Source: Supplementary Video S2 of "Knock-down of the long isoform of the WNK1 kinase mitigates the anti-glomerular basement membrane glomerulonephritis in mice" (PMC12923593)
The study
The authors study L-WNK1 in the kidney glomerulus, using mice with reduced WNK1 in a model of rapidly progressive glomerulonephritis, and cultured glomerular cells treated with WNK463, a WNK kinase inhibitor. In this disease, parietal epithelial cells (PECs) proliferate and migrate within the glomerulus, forming crescents.

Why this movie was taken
It is a wound-healing assay on a cultured mouse PEC line. A 96-pin tool scratches the cell layer, then the cells are treated. Four panels, labelled in the frames: A, DMSO control (top left); B, HB-EGF, 10 ng/mL, a growth factor added to induce PEC proliferation (bottom left); C, WNK463, 1 µM (top right); D, HB-EGF plus WNK463 (bottom right). Phase contrast, no fluorescent marker. The red line represents the initial wound. One image every 2 h for 72 h, at 37 °C; no clock is printed. Scale bar 600 µm.

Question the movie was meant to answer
How do PECs behave around the wound over time, and does this differ with HB-EGF, WNK463 or both?

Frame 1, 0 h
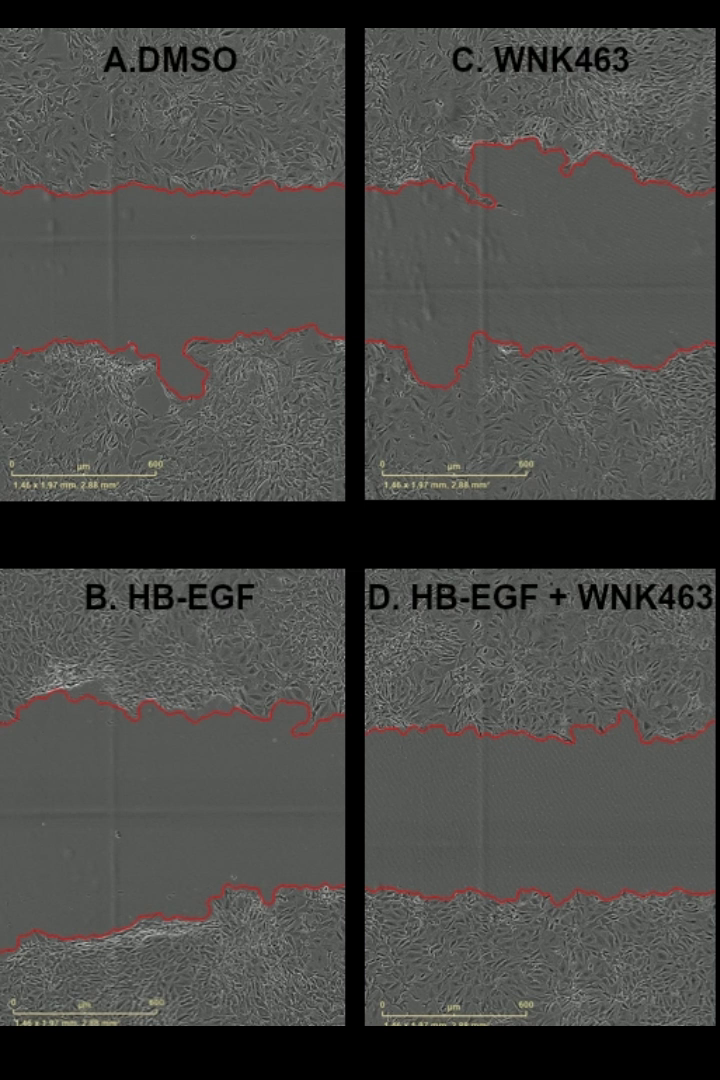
Parietal epithelial cells (PECs) normally form a flat, quiet lining inside Bowman's capsule. In crescentic glomerulonephritis they divide and migrate; in another study HB-EGF made cultured PECs migrate in scratch assays and activated EGF receptor and FAK [PMC6656772]. WNK kinases signal through SPAK/OSR1 to cotransporters such as NKCC1, and so affect ion balance and cell volume; in glioma cells this pathway supports migration [PMC3936893]. WNK463 blocks the whole WNK family, so an effect here could not by itself be assigned to L-WNK1. The scratch frees PECs on one side, and they can refill the space by crawling, spreading or dividing, which wound area alone cannot separate.

At 0 h the PECs have not yet responded: sheets of small, mostly spindle-shaped cells stop at the red line, and the gaps are almost cell-free. Packing is uneven: the HB-EGF sheet below the wound is densest, while DMSO already has bare patches. Phase-bright bands along parts of the HB-EGF margins are probably cells bunched or partly lifted by the pin. The gap spans about 560–700 µm in DMSO, plus one deep notch, and 610–740 µm in HB-EGF plus WNK463, but reaches about 900 µm in WNK463 and 1,000 µm in HB-EGF, so advance from each starting edge is a fairer comparison than closure time.

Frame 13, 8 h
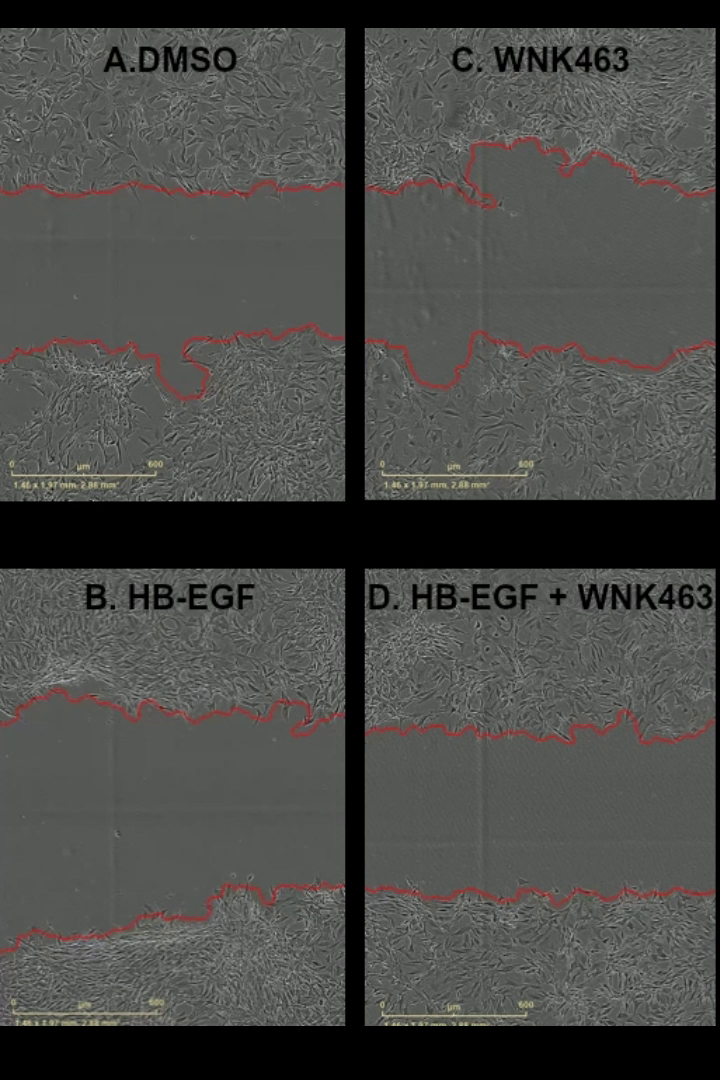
The PECs are mostly rearranging within their sheets, but the first entry is beginning where HB-EGF is present. By 8 h a few elongated cells or cell tips cross the lower margins of HB-EGF and of HB-EGF plus WNK463, reaching roughly 50–70 µm. In DMSO only thin processes poke past the upper edge, and in WNK463 a few cells do so, mostly near a tongue of cells left by the pin. The sheets themselves have not advanced. The difference is a handful of cells, so it only hints at an HB-EGF effect.

With HB-EGF, the bright bunches loosen somewhat and cells behind the lower edge lie in streams roughly parallel to it, as expected if many were crowded, attached cells now re-spreading. In DMSO, PECs on both sides elongate and draw apart, enlarging bare patches, while those below the wound start to pull together into a bright bundle; contractile tension or weakened cell–cell contacts could explain this. The sheets under WNK463 and the combination also loosen slightly. These movements show that the cells can move without net progress forward. Any proliferative effect of HB-EGF cannot be judged from the margins.

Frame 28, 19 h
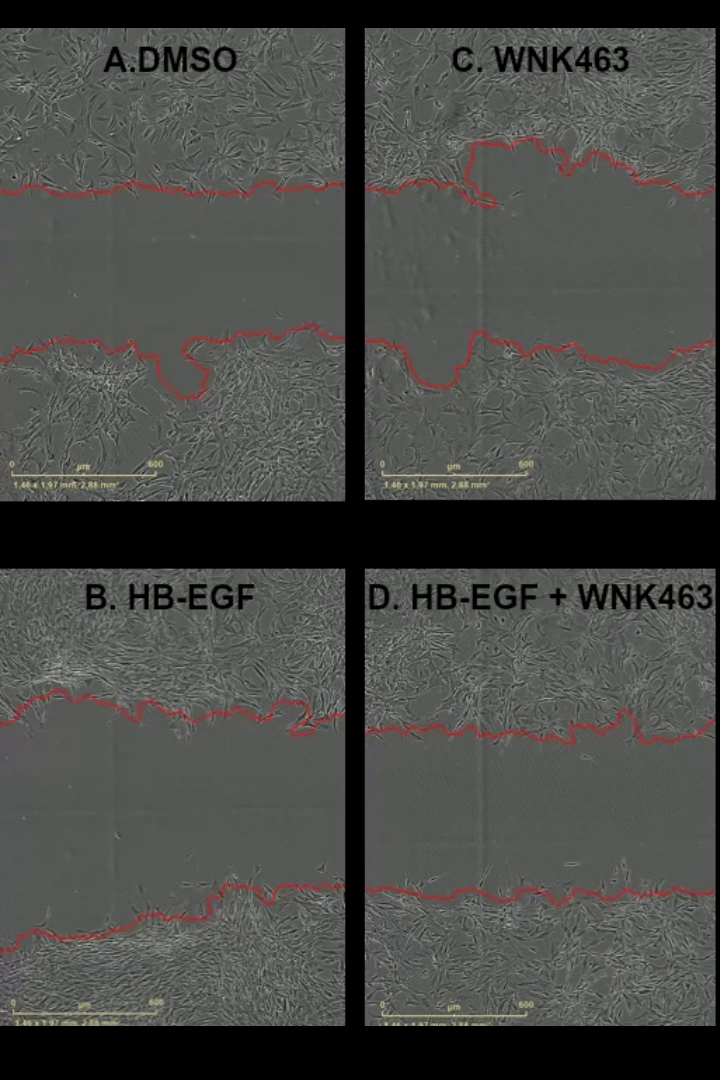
PECs treated with HB-EGF now clearly leave the margins and crawl onto the bare surface. With HB-EGF, elongated cells cross the line all along the lower edge, reaching about 140 µm, and small groups also emerge from the upper edge. With HB-EGF plus WNK463, the lower leaders reach a similar depth, and a few already sit in the gap with no visible contact to the sheet. Entry grows steadily through the interval rather than in one burst.

HB-EGF probably acts through the EGF receptor, whose signalling, with FAK, accompanies HB-EGF-driven migration of cultured PECs in another study [PMC6656772]. Cells leaving singly fit such scattering better than a sheet pushed forward by division, though division behind the edge is not excluded. WNK463 does not prevent this first departure, but one field per condition is shown.

The open edge alone releases only occasional cells. In DMSO one elongated cell crosses the lower line at about 13 h and then sits roughly 100 µm out; with WNK463 alone a few isolated cells lie beyond the upper edge. Both sheets otherwise stay put. DMSO PECs lengthen and gather into bundles around persistent bare patches, so they remain motile without advancing into the wound.

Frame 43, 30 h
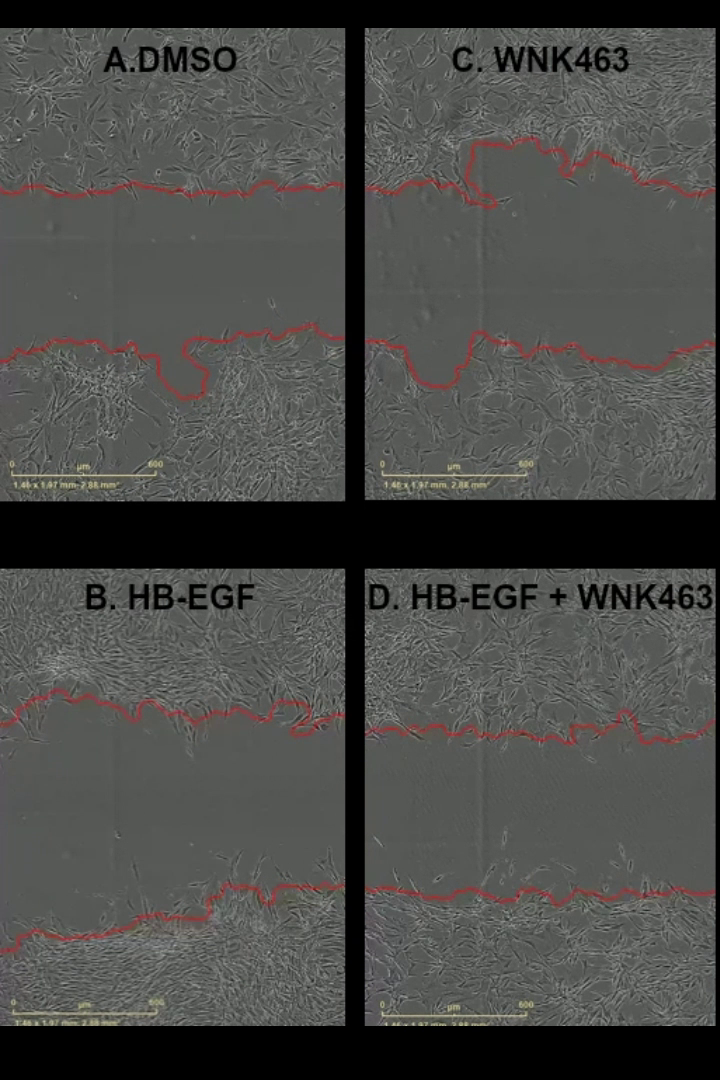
With HB-EGF, PECs are now crawling deeper into the gap, while the sheets behind them barely follow. More cells leave the lower margin, elongated and mostly pointing into the wound, and a small tapered group extends about 130–150 µm from the upper one. With HB-EGF plus WNK463, the farthest cells lie roughly 200–250 µm from the lower edge, up from about 125 µm, and several have no visible contact with the sheet. Blocking WNK kinases therefore does not visibly restrain these pioneers so far, though they are few.

Sustained EGF receptor signalling probably maintains their protrusion and polarity. The sheet below the HB-EGF wound stays densely packed, so division could be supplying cells, but no mitoses are resolved. In the other three conditions the sheets open into strands and bare patches, including the combination; WNK463 may contribute, but DMSO cells do the same, so WNK inhibition is not required for it.

DMSO and WNK463 sheets remain stalled, even at the notches. The lone DMSO cell moves a little farther out; because it was first seen at the line, it crawled in rather than settling from the medium. A few such cells are also present with WNK463. An open edge alone thus permits rare entry, not a general advance.

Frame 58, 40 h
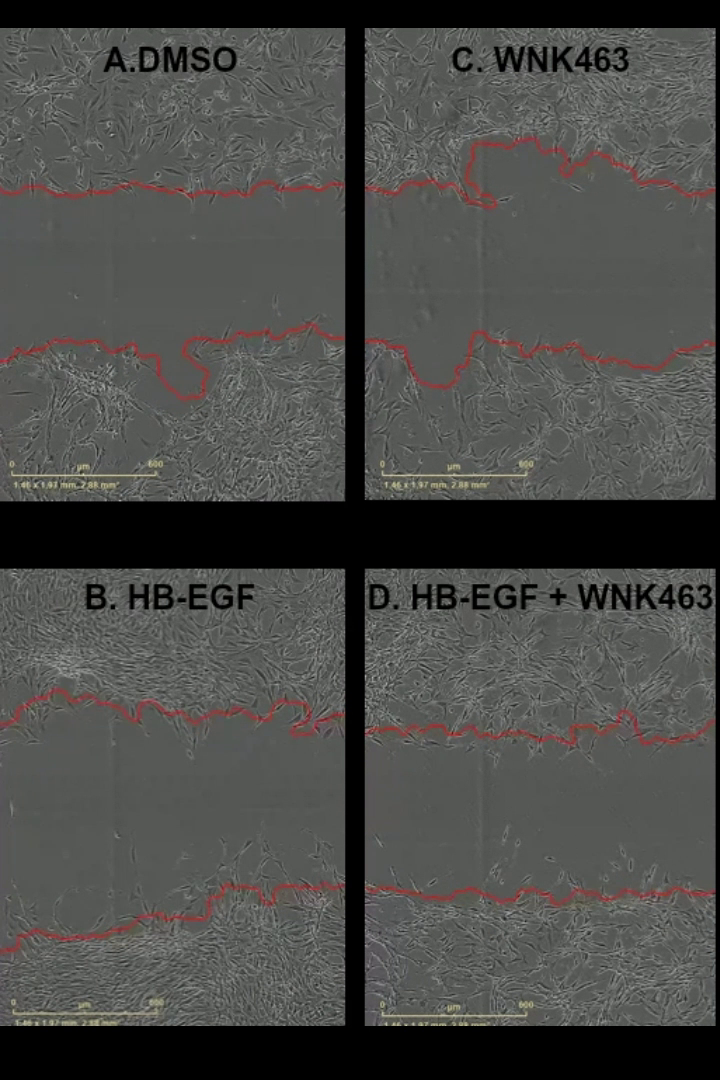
With HB-EGF, the pioneer PECs are becoming a loose, sparse front along the lower edge: more elongated cells occupy the margin, and the farthest now reach about 250–280 µm beyond the line, up from roughly 200 µm. Many still overlap or touch, suggesting loosened contacts rather than complete separation. The tapered upper group has hardly advanced. In contrast, one isolated elongated cell, first seen on the upper side at the edge of the field at about 32 h, crosses to more than 350 µm from the upper margin by 40 h, at roughly 20 µm/h. It may have come from outside the field, but a single PEC can clearly crawl fast and persistently here. Since all share the same medium, HB-EGF alone does not set the pace; local packing, matrix left by the scratch or cell orientation probably matters too.

With HB-EGF plus WNK463, the lower leaders hold near 250 µm, but many more cells leave the upper edge: the area they cover there more than doubles, mostly between about 32 and 36 h. WNK blockade therefore permits fresh departure while individual leaders pause.

DMSO and WNK463 margins remain essentially stalled apart from a few single cells. Below the DMSO wound, cells stay strung in bundles around bare patches, again showing motility without directed entry.

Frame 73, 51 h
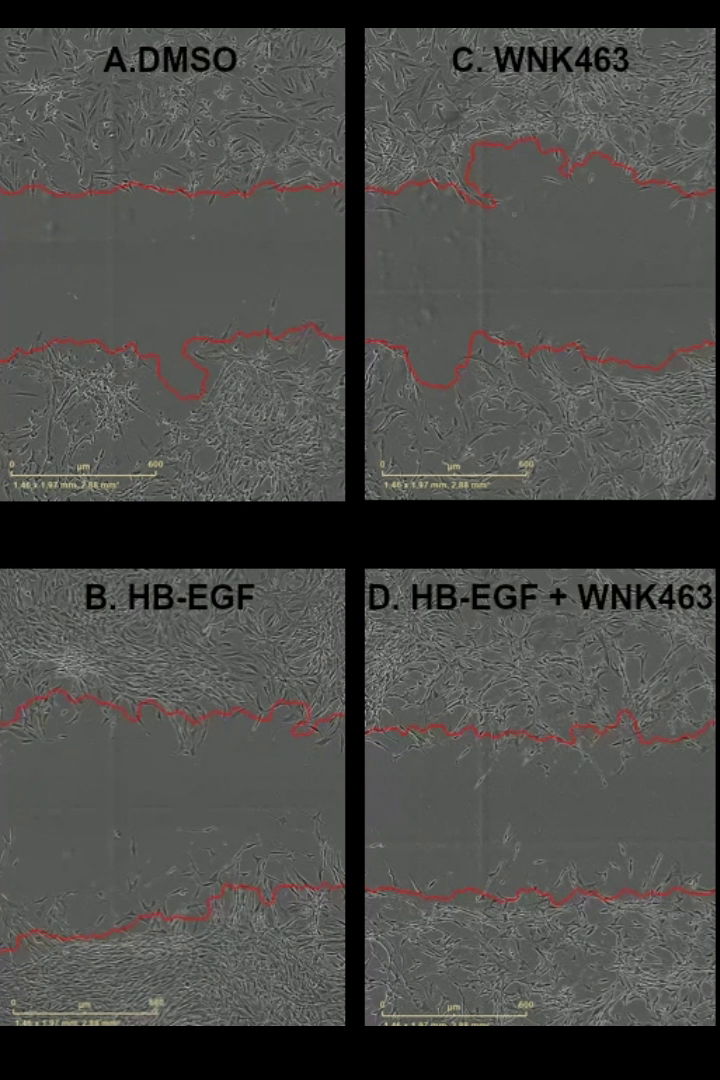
With HB-EGF plus WNK463, PECs keep invading from both margins. Elongated cells lead from the upper edge, some linked end to end, and the farthest now lie about 190–220 µm beyond it, while the first lower leaders are almost parked near 250 µm. From about 47 h another cell crawls up beside them and draws level, so the leaders' halt is not a barrier for all cells. Upper-edge cover grows over the whole interval, so entry here is continuous.

With HB-EGF alone, the lower front fills with more cells and its leaders reach about 300 µm or more. The upper tapered group hardly moves, though single cells keep crossing elsewhere along that margin. The lone crossing cell slows at about 44 h as it nears cells coming from the opposite side. The sheet behind stays the most packed and aligned, whereas the DMSO, WNK463 and combined sheets are open networks. HB-EGF alone might maintain cell number or adhesion, with WNK463 weakening this in the combination, but starting densities differed.

DMSO and WNK463 margins still release only a few cells. In DMSO, the bundle below the wound keeps compacting into a bright cluster, probably through retraction, and rounded cells become more common in the sheet above; phase contrast cannot say whether they are dying, detaching or dividing.

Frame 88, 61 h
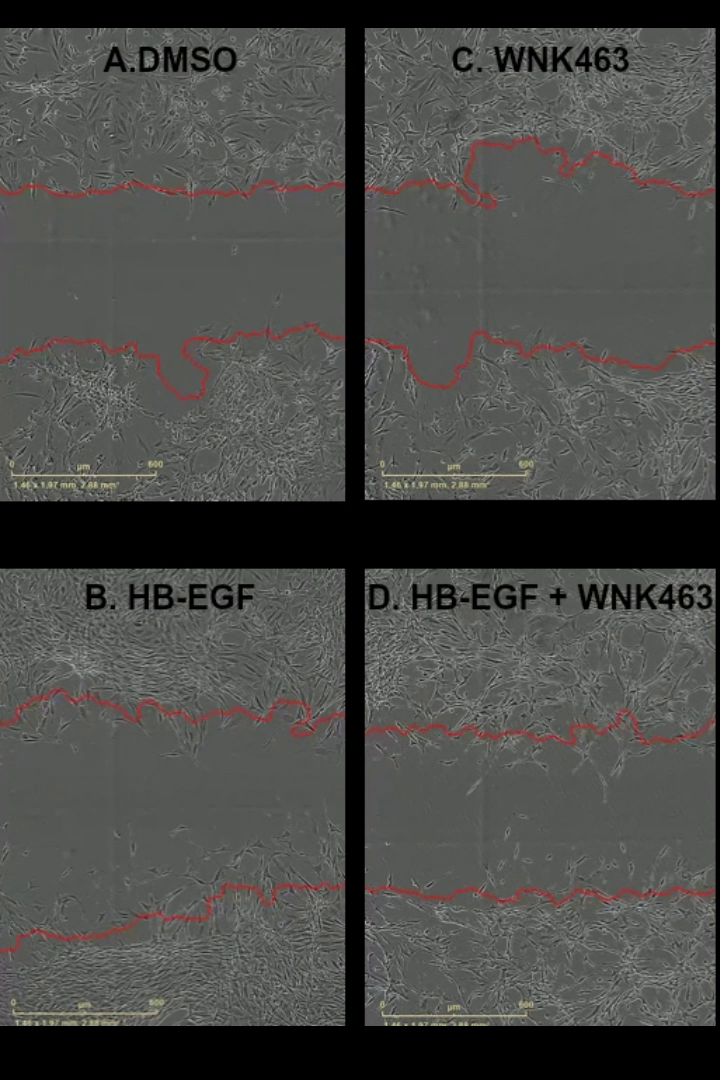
Under HB-EGF plus WNK463, PECs keep invading from both sides. Near the lower leaders, the cell that drew level passes them, moving about 140 µm between 47 and 55 h, roughly 17 µm/h; it then turns sideways alone on bare surface and stops near 300 µm, while the older leaders stay parked. A lone cell may lose direction without neighbours. A chain of elongated cells from the upper margin grows to roughly 220–280 µm beyond the line, which suggests that followers use a leader's path or keep weak contacts with it. Overtaking and chain growth make the earlier pause look like a property of individual cells rather than a general block, so WNK activity does not seem essential for HB-EGF-driven entry here.

With HB-EGF alone, the lower front thickens more than its leaders advance, and the growth of its cover begins to level off. The upper tapered group broadens and sends out a few cells, with others reaching about 180–200 µm. The packed sheet probably supplies recruits, with or without division.

DMSO and WNK463 margins remain stalled except for scattered single cells, so WNK463 alone does not substitute for HB-EGF. The DMSO cluster persists without dispersing.

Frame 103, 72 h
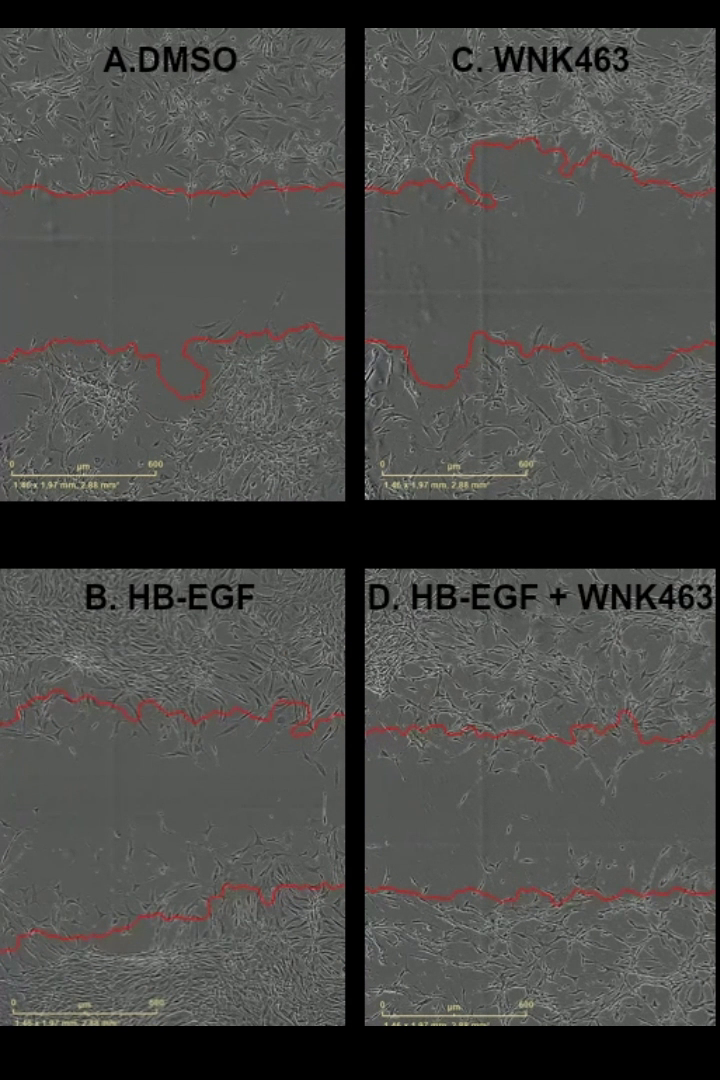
Entry is slowing in both HB-EGF conditions, and no gap has closed by 72 h. PEC cover beyond the lower margins has almost stopped growing, while the upper margins still release some cells. With HB-EGF plus WNK463, the upper chain branches yet stays near 260–290 µm, and the sideways lower leader shifts about without net advance at roughly 300 µm. These cells remain motile but probably lose direction once away from neighbours.

With HB-EGF alone, elongated cells break away from the upper margin, some to about 220–250 µm, and lower leaders reach roughly 350–400 µm. Bare surface widens just behind part of the lower line. Cells leaving faster than they are replaced, or a sheet contracting backward, would explain it better than a sheet pushed forward by division.

DMSO and WNK463 keep only a handful of cells in the gap and their margins never advance appreciably. The WNK463 sheets, like the combined ones, have thinned into open networks. The DMSO cluster remains compact and bright, with rounded cells scattered through both DMSO sheets.

In these fields, HB-EGF triggers entry that WNK blockade does not abolish. Only the lower front is sparser with WNK463; the upper one is at least as full. A weaker lower front could mean partial WNK dependence or simply a sparser starting sheet; replicates and proliferation markers would be needed.

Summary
PECs normally line Bowman's capsule quietly. Here, an open edge alone releases only occasional cells, whereas HB-EGF, probably through EGF receptor signalling, drives steady entry. By 8 h the first cells or tips cross the lower line in both HB-EGF conditions; by 19 h many single elongated cells have crossed, to about 140 µm.

With HB-EGF alone, lower-edge leaders reach about 250–280 µm by 40 h, at least 300 µm by 51 h and roughly 350–400 µm by 72 h, while the upper edge lags but keeps releasing cells. One lone cell crosses most of the gap from the upper side at roughly 20 µm/h. With HB-EGF plus WNK463, lower leaders stall near 250 µm from 30–40 h and one later cell overtakes them to about 300 µm; upper entry surges after about 32 h and continues.

DMSO and WNK463 margins remain essentially stalled, with a few isolated cells beyond each, although cells behind them move and change shape. No wound closes. Entry by loose, often separate cells suggests crawling more than a sheet pushed by division, but division is not resolved.

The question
The movie answers partly. HB-EGF clearly promotes entry in these fields: at 72 h cells in the DMSO and WNK463 gaps cover only roughly 8–16% of the area covered with HB-EGF. WNK463 alone produces no appreciable advance, but against an already stalled control an inhibitory effect could hardly show; in the companion podocyte movie, where DMSO cells fill the gap by 72 h, WNK463 leaves it largely open. In PECs, WNK463 does not abolish HB-EGF-driven entry. Total cover in the combination is about three-quarters or more of that with HB-EGF alone: roughly half or a little more at the lower edge, but equal or greater at the upper. The lower deficit could reflect partial inhibition of migration, fewer divisions or the sparser starting sheet. One field per condition, uneven wounds and no proliferation marker prevent separating these, and pan-WNK inhibition cannot identify L-WNK1.

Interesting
First, with HB-EGF alone the lower edge invades more than the upper, despite shared medium, yet under the combination the upper edge slightly exceeds the lower. Local packing, cell alignment or scratched matrix may gate the response. The asymmetry is clear; its cause is uncertain. Uniform wounds on defined matrix, with varied density, would test it.

Second, DMSO PECs below the wound gather from the first hours into a bundle that compacts and stays compact to 72 h, while rounded cells accumulate; the HB-EGF sheet stays the most packed and aligned. HB-EGF may support survival, adhesion or division. I am moderately confident in the difference, but starting packing differed. Density-matched cultures with death, Ki-67 and adhesion markers would help.

Third, the sheets open into networks under DMSO, WNK463 and the combination, visibly by 30 h, yet only the combination releases many invaders. Sheet loosening is therefore neither specific to WNK463 nor sufficient for entry. Perhaps HB-EGF preserves packing through WNK-dependent division, volume or adhesion, but entry itself needs less WNK activity. This is tentative. Nuclear tracking, EdU, junction staining and volume measurements, with WNK1-specific knockdown and rescue, could separate these.

